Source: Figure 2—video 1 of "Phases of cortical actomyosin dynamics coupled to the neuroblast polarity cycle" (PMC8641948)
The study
The authors image neuroblasts (asymmetrically dividing neural stem cells) in brain explants from third-instar Drosophila larvae, using rapid spinning disk confocal imaging of the whole cell volume, to ask how the cortical actin cytoskeleton relates to the polarity protein aPKC through the division cycle.

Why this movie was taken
It collects the replicate recordings used for timing measurements (the paper gives n = 13 neuroblasts). No drug treatment is mentioned. Left panel: aPKC-GFP, expressed from its endogenous promoter. Middle: mRuby-LifeAct, an F-actin sensor driven by insc-GAL4/UAS in neuroblasts and their progeny. Right: merge, aPKC green and LifeAct magenta. Each image is a maximum intensity projection of the front hemisphere of the cell; about 40 sections, 0.5 µm apart, were taken every 10–15 s. Replicates carry larva and neuroblast (NB) numbers; the clock, relative to nuclear envelope breakdown (NEB), should restart with each replicate. No scale bar or pole labels are visible in the two frames seen.

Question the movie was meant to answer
Do aPKC and actin signals move on the neuroblast cortex, and if so, when relative to NEB and to each other?

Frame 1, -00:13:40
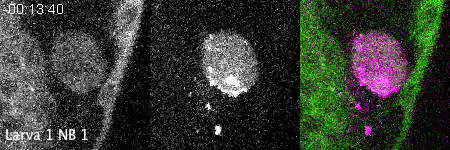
The large cell here is a larval brain neuroblast, a stem cell that divides asymmetrically into another neuroblast and a smaller ganglion mother cell. From other work, the kinase aPKC is largely cytoplasmic in interphase, is recruited to the apical cortex as mitosis begins, gathers into a cap that excludes fate determinants toward the basal side, and disperses late in division. That polarity depends on F-actin; the experiment asks whether cortical actin moves too, and whether its movements coincide with those of aPKC around NEB.

Nearly 14 minutes before NEB, this neuroblast is not yet visibly polarized for aPKC: aPKC-GFP is dim and grainy across the cell, with no cap, as expected of a mostly cytoplasmic pool. F-actin is already uneven. LifeAct covers the imaged hemisphere but is much stronger in an irregular patch at one end, with smaller patches along the adjoining flank. That patch could be cortical actin, or LifeAct-expressing progeny still attached from an earlier division; a single projection cannot separate these or identify the apical pole. The neighbouring tissue, including a bright strip beside the neuroblast, carries aPKC but almost no LifeAct, consistent with endogenous aPKC expression and a driver restricted to the neuroblast lineage. Whether any of this actin is moving needs later frames.

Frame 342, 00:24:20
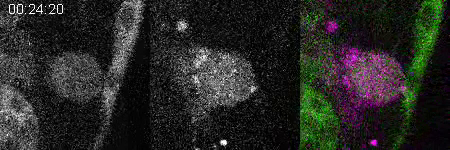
The neuroblast ran through a full polarity cycle, with its actin restless before aPKC polarized. As the cell rounded up between 14 and 8 minutes before NEB, the brightest F-actin shifted from the lower end to the upper-left margin, and by 4 minutes before NEB it was strong along the lower edge again. Such rapid redistribution makes the early patch more likely cortical actin than attached progeny.

From about 3 minutes before NEB, aPKC appeared as separate patches across the upper hemisphere. They drew together near one pole by a minute after NEB and formed a compact cap by 3 minutes, identifying this as the apical pole. F-actin rose at the same pole between 2 and 5 minutes. The cap's total brightness kept growing, so recruitment must add to any actin-dependent gathering of patches.

Then the direction reversed. At 8 minutes the cap opened into a wide ring of patches reaching down the flanks, and by 10 it was gone, while F-actin left the apical side and lined the basal edge until about 12 minutes. This is probably anaphase and cytokinesis, although no furrow or daughter is clear. Now aPKC is diffuse and the cell has lost its round mitotic shape, with uneven actin along one flank, resembling interphase. Overall LifeAct dimming could be partly bleaching.

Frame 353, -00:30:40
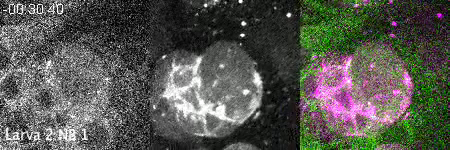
This is a different neuroblast (larva 2, NB 1), about 31 minutes before its own NEB, so its differences from the last cell are not changes over time. It appears to be in interphase and not yet polarized: aPKC-GFP is faint and grainy throughout, with no cap, so aPKC is probably mostly cytoplasmic.

F-actin is already strongly organized. LifeAct outlines a cluster of smaller cells against one side of the neuroblast, probably ganglion mother cells and other progeny still expressing the sensor. It is strongest where these cells meet each other and the neuroblast, though two membranes contribute at each contact. The neuroblast's free surface has scattered actin puncta and a brighter stretch along its lower-right edge. Because progeny normally bud basally, the opposite side is the likely future apical pole, which a later aPKC cap would test.

Since progeny can look this bright, the first cell's early patch could still have included them.

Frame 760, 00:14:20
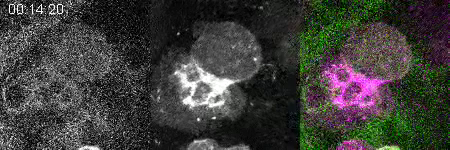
This neuroblast polarized, divided and lost its aPKC cap. Before that its free cortex pulsed. At least seven times between 30 and 9 minutes before NEB, F-actin brightened across the exposed surface and rim and had faded a minute or so later, while the neighbouring progeny stayed steady. The actin was therefore flickering rather than gradually fading, and aPKC stayed diffuse throughout. Views a minute apart cannot give the true rhythm.

In the last five minutes before NEB the large pulses died down and small protrusions bulged from the cell. aPKC lined the upper cortex from about 3 minutes before NEB, a broad crescent that had become a narrower, brighter cap by 3 minutes after, with F-actin enriched there too. Gathering of aPKC toward the pole, with further recruitment, would explain this.

From 6 to 8 minutes the cell elongated along the cap axis. At 8 minutes the cap was spreading over the dome, and F-actin had left the apical half for the lower one. By 9 minutes a smaller, round neuroblast faced dense basal actin, and by 10 minutes the cap was gone. A dim cell beyond this contact is probably the new ganglion mother cell.

My predicted apical pole was only roughly right: the cap formed to one side of the old progeny cluster, not directly opposite it.

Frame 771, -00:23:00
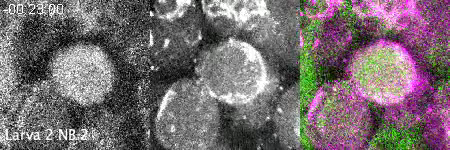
This is a third neuroblast (larva 2, NB 2), 23 minutes before its own NEB, and it is unpolarized for aPKC while its cortical F-actin is already asymmetric and being remodelled. aPKC-GFP fills the cell evenly with no cap, as a cytoplasmic pool would. It is brighter than in the adjacent neuroblast at lower left, which could reflect cell-cycle stage, expression level or depth.

LifeAct forms a broad crescent along the right and lower cortex, leaving the opposite side weak. Within the first minute, the crescent thinned along its right and lower-right stretch and thickened toward the upper right, while a bright punctum on the upper-left surface disappeared. Turnover this fast suggests dynamic cortical actin, though a contacting cell could contribute to the rim. One minute is too short to show a sustained flow.

The adjacent neuroblast also has a LifeAct-rich edge without an aPKC cap, so actin asymmetry alone does not mark the apical pole.

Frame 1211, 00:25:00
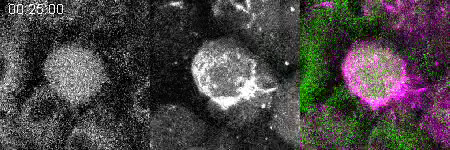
This neuroblast's cortical actin pulsed before aPKC polarized, and the cell then divided asymmetrically. F-actin flared over the exposed surface at about 18, 14, 11 and 7 minutes before NEB and subsided between flares, each time with a different distribution, while aPKC stayed diffuse. The early actin crescent was therefore one passing state, and it did not mark the apical pole.

aPKC brightened along the upper cortex from about 4 minutes before NEB, formed a broad, flattened crescent at NEB, and tightened into a narrower cap by 5 minutes after, as F-actin also rose over the apical half. Cortical transport toward the pole could explain both, with recruitment adding to the cap.

By 9 minutes after NEB the cell had elongated and tapered basally. F-actin lined its lower flanks, probably reflecting contractile activity near a basally shifted furrow, while aPKC spread as patches over the larger apical half. By 11 minutes the neuroblast was round and the cap gone, with F-actin concentrated basally, probably at the contact with its new daughter.

From about 20 minutes patchy actin returned, and now it covers much of the surface, with a spike beside the basal zone, while aPKC stays diffuse: actin remains dynamic without aPKC polarity.

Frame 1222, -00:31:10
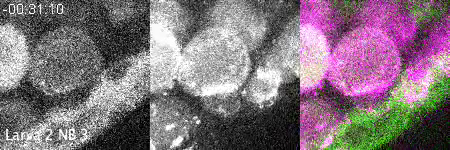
This is a fourth neuroblast (larva 2, NB 3), first seen about 32 minutes before its own NEB. It is not yet visibly polarized for aPKC, although its F-actin is already asymmetric. aPKC-GFP is grainy throughout, with at most a faint edge along the lower cortex and no cap, so most of it is probably cytoplasmic.

LifeAct is strongest in a crescent on the lower cortex, against small cells that are probably earlier progeny. If so, this is the likely basal side, though both cells may contribute actin at that contact. Within a minute the crescent's left end faded while its centre stayed dense, and the thin rim around the upper cortex and a bright strand between the small cells dimmed. Rapid actin turnover could explain this, but so could a small focus shift; directed flow is not shown.

The left-hand neighbour is much brighter for aPKC and has its own dense actin patch, again without an aPKC cap.

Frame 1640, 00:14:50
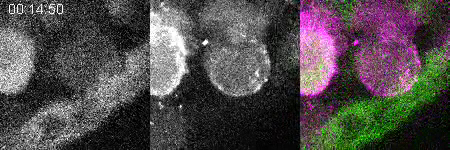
This neuroblast shows most directly that aPKC shifts toward the apical pole. The actin crescent at the progeny contact was still dense 24 minutes before NEB. From about 23 to 2 minutes before, F-actin clumps covered the imaged surface and were rearranged from each minute to the next, sometimes flaring, as expected of the neuroblast's own dynamic cortex. aPKC was diffuse for most of this time, but from about 5 minutes before NEB it formed foci near the middle of the imaged face.

Over the next minutes the aPKC foci gave way to signal closer and closer to the upper pole. The centre of the aPKC excess lay just below the cell's equator at 5 minutes before NEB, about half a radius above it at NEB, and three-quarters of a radius above it by 5 minutes after, when it was a tight cap opposite the early progeny contact. This supports the predicted basal side. The actin clumps broke up as aPKC shifted. Cortical transport explains such a progressive shift well, although biased loss and recruitment could contribute.

By 8 minutes the cell was strongly elongated along that axis, with F-actin on its lower flanks and aPKC spreading down the sides. A minute later the neuroblast was round, with F-actin along its basal edge, and by 10 minutes the cap was almost gone. Now its cortex is thin, with a few patches on the right, consistent with completed division, but no daughter is clearly visible.

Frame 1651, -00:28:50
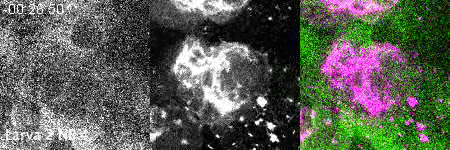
This is another neuroblast (its label appears to read larva 2, NB 4), about 27 minutes before its own NEB, so none of its differences from the last cell are changes over time. It is not detectably polarized for aPKC. aPKC-GFP is so faint and noisy that the cell hardly stands out from the surrounding tissue, and no cap is visible; a mostly cytoplasmic interphase pool would look like this, but weak cortical aPKC could be missed.

Its F-actin is strongly asymmetric. LifeAct outlines several small, dark-centred cells beside the neuroblast, probably its progeny, and is dense where they meet it and along the adjoining lower cortex, while the neuroblast's far side has only a thin, broken rim. Both partners may contribute actin at those contacts. If these cells budded basally, aPKC should later cap the sparse far side, though earlier replicates show that this prediction can be only approximate. This single view cannot show whether the actin is moving.

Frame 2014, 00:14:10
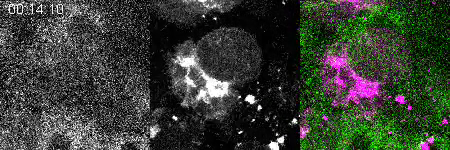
This neuroblast's free cortex pulsed with actin, then polarized aPKC, and the cell divided. At about 26, 21, 17, 12 and 7 minutes before NEB, F-actin lit the whole exposed surface and rim, while in the views between flares that side was almost bare. The progeny beside it stayed steady, so the pulses belong to the neuroblast. aPKC remained undetectable at the cortex. The surface is sampled once a minute here, so the pulses could be more frequent than they appear.

Just before NEB, aPKC formed a faint upper crescent, which became a bright, compact cap by 6 to 7 minutes after. By then the capped end bulged with little F-actin while the lower cortex kept a strong rim. In other work, actin and myosin clear from the apical cortex as it expands at anaphase onset [PMC10331462], which would fit.

At 8 minutes the cap was wider. A minute later it was no longer detectable and the cell was pear-shaped, with a narrow basal bulge rimmed by F-actin, probably the forming daughter. By 10 minutes the neuroblast was round with weak cortical F-actin, facing dense actin basally. A dim cell beyond this zone may be the new daughter. The cap formed beside the progeny cluster, so my far-side prediction was only approximate.

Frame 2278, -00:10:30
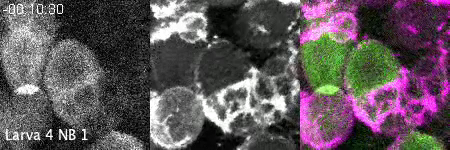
The larva 3 neuroblast repeated the sequence but held its cap longer before dividing. From 12 to 4 minutes before NEB it was round, and the brightest stretches of its F-actin rim kept changing place. aPKC appeared along the upper-left rim about 3 minutes before NEB and lined the apical cortex broadly at NEB. By 2:40 it was a tighter, brighter cap over a strengthened F-actin rim, consistent with coalescence plus recruitment.

The cap lasted until about 11 minutes, two to three minutes beyond the earlier cells. Within a minute it then spread into a thin rim over the whole apical dome, as the cell elongated and F-actin became densest at the opposite end. By 13:40 the neuroblast was round, with faint aPKC around its rim and F-actin basally, probably just after division. The cap thus lay opposite this basal end, though beside the older progeny cluster.

The new field is larva 4, NB 1. Its central neuroblast, probably the tracked one, has diffuse aPKC excluded from a dark nucleus, consistent with an intact envelope 10 minutes before NEB. F-actin is dense mainly at its progeny contact. The sharp aPKC lens between the two left-hand cells is probably a neighbour's apical cap, perhaps belonging to the rounded lower cell, showing that neighbouring neuroblasts cycle independently.

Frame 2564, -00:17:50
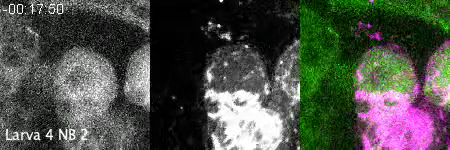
The tracked larva 4 neuroblast (NB 1) began to polarize aPKC before NEB and lost its cap about 10 minutes after. aPKC was already slightly brighter along the upper cortex by 5:30 before NEB and formed a broad crescent opposite the progeny by 2:30 before. F-actin spread up from the progeny contact over the same minutes. By 3:30 after NEB aPKC was a compact, brighter cap, and from then until 8:30 F-actin surrounded the rounded cell, including its apical half. This again fits coalescence plus recruitment.

At 9:30 the cell reversed this arrangement within a minute: F-actin cleared from the dome and became dense basally while the cap spread downward. By 10:30 the neuroblast was round, with only weak aPKC patches over the dome, probably just after cytokinesis; by 15:30 aPKC was largely diffuse.

The neighbour's aPKC lens thinned from 3:30 before NEB and was gone by 3:30 after, as the rounded cell below it concentrated actin at its far end and became smaller. This supports assigning the lens to that cell, which was probably dividing ahead of this one.

The new cell, larva 4 NB 2, is 17:50 before its own NEB. Its aPKC is diffuse and uncapped, while sparse actin patches dot its free surface above a LifeAct-dense progeny cluster.

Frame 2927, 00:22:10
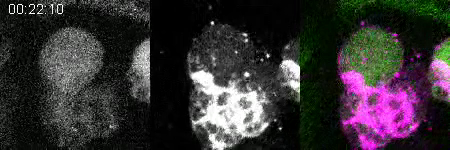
This neuroblast polarized earlier relative to NEB than most of the others, but actin still changed first. By 10:50 before NEB, its sparse actin puncta had grown into clumps and streaks over the free surface, while aPKC was diffuse. Six minutes later the clumps had largely dispersed into a finer, more continuous rim, and aPKC lined the apical cortex as a thin, broad crescent. By 2:10 after NEB, aPKC was a thick, narrower cap with F-actin enriched beneath it, consistent with coalescence plus recruitment. The cap lay opposite the progeny cluster, as basal budding predicts.

By 9:10 the cap had spread and weakened across the apical dome, with small patches remaining, while F-actin formed a dense band at a basal constriction. This probably marks late cytokinesis, with the dim cell below it a candidate daughter. By 15:10 aPKC was diffuse. Now the neuroblast tapers toward its progeny and faint actin patches have returned on one flank, suggesting interphase-like cortical activity is resuming.

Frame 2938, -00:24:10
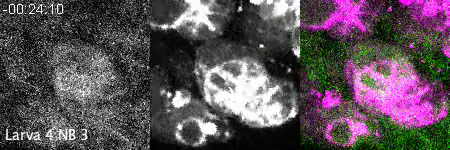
This is another neuroblast (larva 4, NB 3), about 24 minutes before its own NEB, so its differences from the last cell are not changes over time. It is not detectably polarized: aPKC-GFP is a faint, grainy haze with no cap, as expected if most of the kinase is cytoplasmic, although weak cortical aPKC could be lost in the noise.

LifeAct is dominated by a dense cluster of small, dark-centred cells, probably its progeny, packed against one another with actin along their contacts. In projection this cluster overlaps much of the aPKC-containing neuroblast and extends toward the lower right, so the neuroblast's own cortical actin can be judged only on its upper and left margins, where it is weak. If the progeny budded basally, a later aPKC cap should form toward the upper left, though earlier cells make that prediction approximate. Actin movement cannot be judged from this single view.

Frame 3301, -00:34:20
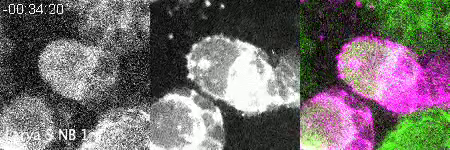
The larva 4 neuroblast (NB 3) showed brief actin flares before polarizing aPKC, then spread the cap over its apical dome. F-actin lit its free surface at about 23 minutes before NEB, faded, persisted along the left flank, and flared again at 10 minutes before, while aPKC was diffuse. The cell then rounded around a dark nucleus with the upper surface clear and F-actin low on the left. A thin aPKC rim was visible around the upper cell by 4 minutes before NEB.

aPKC concentrated at the side opposite the progeny from a minute before NEB and formed a tight, bright cap by 2:50, supporting the predicted axis. The cap then went on enlarging and brightening until about 8 minutes while F-actin also rose over the apical surface, so recruitment continued after the cap had gathered.

By 9:50 the cap was breaking into patches over a rounder neuroblast, and by 10:50 small patches dotted the whole dome, probably during or just after cytokinesis, with F-actin dense at the basal contact. By 14:50 aPKC had faded.

The new neuroblast (apparently larva 5, NB 1), 34 minutes before NEB, has diffuse aPKC, a punctate actin rim and dense actin at its probable progeny contact. A neighbouring aPKC-rich cell lacks LifeAct, probably because the driver is inactive there.

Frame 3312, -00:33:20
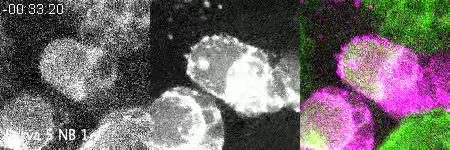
The larva 5 neuroblast is still unpolarized for aPKC 33 minutes before NEB, but its free cortex is already turning over actin. Within one minute, separate LifeAct puncta on the side away from the progeny gave way to a more continuous strip with a short spike at its upper end, and the lowest punctum disappeared. Local assembly and disassembly, or short-range movement, could explain this; no sustained flow toward a pole is evident.

A larger bright LifeAct spot just inside that margin hardly changed, so not all actin here turns over equally fast. It may be a stable patch on the near surface or an internal structure, which a projection cannot separate.

The dense progeny contact kept its position, and clearer dark-centred outlines beyond it support its assignment to daughter cells. aPKC remains grainy throughout, without a cap, so this early actin remodelling again occurs without visible aPKC polarity.

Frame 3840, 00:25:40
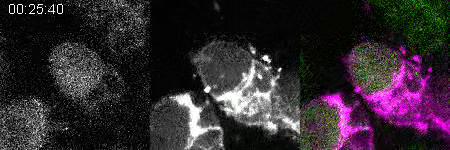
This neuroblast followed the same order, actin remodelling before aPKC polarity, and then divided rather late. By 23 minutes before NEB, F-actin puncta ringed the free surface; nine minutes later they had given way to a smoother rim, while aPKC remained diffuse around a darker nucleus. The larger LifeAct spot was gone by the first of these views, so its earlier stability was brief.

aPKC lined the upper cortex faintly from about 7 minutes before NEB, as the cell rounded, and was brightest around NEB, as a crescent obliquely opposite the progeny. It remained there over an F-actin rim for about ten minutes while weakening, so in this cell the cap did not keep growing after NEB, although bleaching may contribute.

At 10:40 the cell stretched toward its progeny, with F-actin cleared from the capped half and dense in the other. By 12:40 the cap had dispersed and the round neuroblast was bounded basally by a thick actin band. aPKC then lingered along this progeny-facing rim for a few minutes, suggesting that it had spread basally before dissociating. A dim, flattened cell beyond the band is probably the new daughter. Now the band is thinner, the cell tapers again and aPKC is diffuse, suggesting return to interphase. Progeny outlines have emerged as LifeAct dimmed, but bleaching could explain that.

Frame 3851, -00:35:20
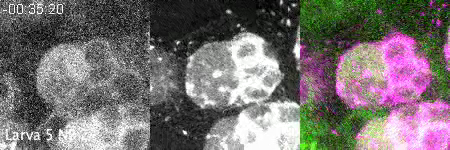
This is another neuroblast (larva 5, apparently NB 2), about 35 minutes before its own NEB, so its differences from the last cell are not changes over time. It is not yet polarized for aPKC. aPKC-GFP is grainy throughout, as a mostly cytoplasmic pool would be, with a somewhat brighter zone in the upper interior beside the progeny but no crescent at the cortex.

Its cortical actin is already patchy. LifeAct marks irregular clumps along the lower-left and lower free margins and a few isolated spots over the imaged face, while the upper margin has only a thin rim. These clumps resemble the interphase patches of earlier cells that later dispersed or rearranged, but one view cannot show whether they move.

Several small, dark-centred cells pack against the right side, probably progeny, with dense LifeAct at their contacts. If they budded basally, the aPKC cap should form roughly to the left, an approximate prediction given earlier replicates.

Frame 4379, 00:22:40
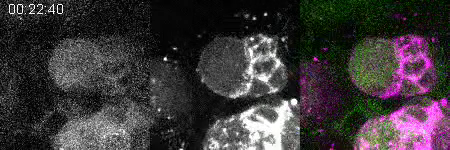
This neuroblast again remodelled its actin before polarizing aPKC, but the cap did not form where I predicted. A large central actin patch grew about 31 minutes before NEB and shrank within about 5 minutes, while clumps persisted along the lower free cortex. By 6:20 before NEB, F-actin formed a thick, ragged sheet along the left and lower-left cortex.

Small aPKC foci appeared on the imaged face from about 12 minutes before NEB and became more numerous in its upper half by 5 to 2 minutes before. They merged into a bright, compact cap at the upper end by 1 to 2 minutes after NEB, beside the progeny rather than opposite them, as the actin sheet broke into finer patches and cleared. The dense actin therefore did not mark the apical pole. Foci growing into patches that gather at the pole match the published sequence [PMC6524966].

From 9:40 the cap spread down the dome, with F-actin cleared apically and dense along the lower edge. By 11:40 it was gone and the neuroblast was smaller and rounder, suggesting completed division, though no daughter is clearly identifiable; a little aPKC lingered on the progeny-facing rim. Now aPKC is diffuse and the free cortex is smooth and actin-poor, so interphase-like patches have not yet visibly returned, although LifeAct dimming could hide weak ones.

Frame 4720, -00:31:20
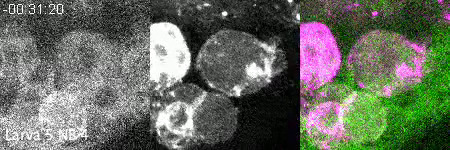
The intervening neuroblast (larva 5, NB 3) remodelled its actin, polarized aPKC and visibly divided. From 10 to 4 minutes before NEB, large F-actin clumps changed from minute to minute over its face above a dense basal band, while aPKC was at most faintly apical. By 3 minutes before NEB the clumps had become finer streaks and aPKC lined the apical cortex; after NEB it was a broad cap that thickened until 7:10, consistent with coalescence plus recruitment.

At 8:10 the cell had elongated, and F-actin had left the capped half and filled the basal half. At 9:10 a constriction separated the apical neuroblast from a basal lobe containing aPKC only diffusely, the new daughter: an asymmetric cytokinesis with actin massed basally. The cap meanwhile spread as a thin rim down the progeny-facing side, where it lingered until about 15 minutes. Faint actin puncta then dotted the free cortex again, as aPKC became diffuse. The cap lay opposite the newest daughter, though beside the older cluster. In other work, neuroblasts align their division with the last-born daughter [PMC6138640], so older progeny are an imperfect guide to the axis.

The new cell, larva 5 NB 4, is 31 minutes before NEB: faint aPKC surrounds a darker nucleus without a cap, and dense LifeAct clumps lie at its tapered end, either cortical actin or overlapping progeny.

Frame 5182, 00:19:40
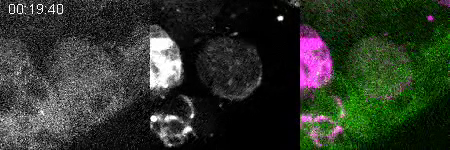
This neuroblast's cortical actin switched from pulses to an apical and then a basal flow as aPKC gathered and dispersed. Between 31 and 13 minutes before NEB the tapered end rounded up and its LifeAct clumps largely vanished, so they were more likely the cell's own cortical actin than progeny. Followed at 10-second steps (the same cell in Video 2), F-actin pulsed over the imaged surface about every 70 seconds from 15 to 4 minutes before NEB, while its neighbour did not.

The pulses then stopped, and from about 3 minutes before NEB until 7 after, actin features drifted steadily toward the upper pole. aPKC foci, scattered over the upper face by 4 minutes before NEB, gathered there at the same time into a compact cap by 2 to 3 minutes after NEB. The match in time and direction suggests that flowing cortex carries aPKC, though it does not prove it, and recruitment must also brighten the cap.

From about 7 minutes the drift reversed toward the basal pole. At 8:40 the cell was elongated, with little F-actin on the capped half and aPKC spreading down it. At 9:40 a small basal bud, rich in F-actin, was pinching off: the new daughter. By 10:40 the neuroblast was round, with F-actin lining its basal edge and only aPKC patches left. Now aPKC is diffuse and only a faint lower rim remains; bleaching may contribute to that dimming.

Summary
Larval neuroblasts pulse with cortical actin, then build and dismantle an apical aPKC domain once per division. The movie follows 13 neuroblasts, each on its own clock relative to NEB. From about 35 to 5 minutes before NEB, aPKC was mostly diffuse and uncapped, while F-actin clumps, crescents or whole-surface flares came and went within a minute or two. The flares were strongest in larva 2 NB 1, NB 2 and NB 4, while nearby progeny stayed steady. Between about 7 and 1 minutes before NEB, the pulses gave way to finer, more continuous actin, and aPKC appeared as foci or a broad apical crescent. This was a compact cap by about 2–5 minutes after NEB in most cells, and in about half of them F-actin clearly rose over the apical half too. At about 8–10 minutes in eleven cells, and 11–13 in larva 5 NB 1 and larva 3, the arrangement reversed: most cells elongated, F-actin left the apical dome for the basal side, and the cap spread or broke into patches and disappeared, around cytokinesis. aPKC was then diffuse, and some cells regained actin patches. Known work shows that actin-dependent cortical flow gathers aPKC patches and that the flow reverses at anaphase [PMC6524966].

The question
Largely yes. Actin is mobile long before NEB, but without lasting direction or visible aPKC polarity. Around NEB both signals shift apically. In larva 2 NB 3, the centre of the aPKC signal moved from just below the equator 5 minutes before NEB to three-quarters of a radius above it by 5 minutes after. In larva 5 NB 4, followed at 10-second steps (the same cell in Video 2), actin pulsed about every 70 seconds until 4 minutes before NEB, drifted apically from 3 minutes before until 7 after, and then drifted basally as the cell divided; aPKC gathered and spread in step. Elsewhere the views I compared are a minute apart, too coarse for the rhythm of pulses or the speed of flow. Growing cap brightness shows that recruitment contributes as well. Whether actin drives aPKC movement is untested here, because nothing was perturbed.

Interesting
1. The cap often formed beside, not opposite, the older progeny cluster (larva 2 NB 4, larva 3, larva 5 NB 2), yet in larva 5 NB 3 it lay opposite the daughter then born. Neuroblasts are known to align division with their last-born daughter [PMC6138640], so the older cluster may simply have shifted away. I am moderately confident of the geometry, less of the cause. Tracking the newest daughter in 3D over successive divisions would test it.

2. Actin pulses stopped as directed drift began. One cortical machinery may be switched from pulsing to flowing at mitotic entry. The switch is secure in larva 5 NB 4 and likely in the other strongly pulsing cells; its cause is a guess. Imaging myosin and a Rho activity sensor through NEB, with a second actin probe to check for LifeAct artefacts, would test it.

3. At cap loss, aPKC spread down the flanks and sometimes lingered on the progeny-facing rim (larva 5 NB 1 and NB 3), while F-actin cleared from the dome. Basal flow, membrane expansion and dissociation could each contribute. Confidence is moderate for the spreading, low for the mechanism. Photoconverting cap aPKC, with a membrane marker and myosin inhibition, would distinguish them.

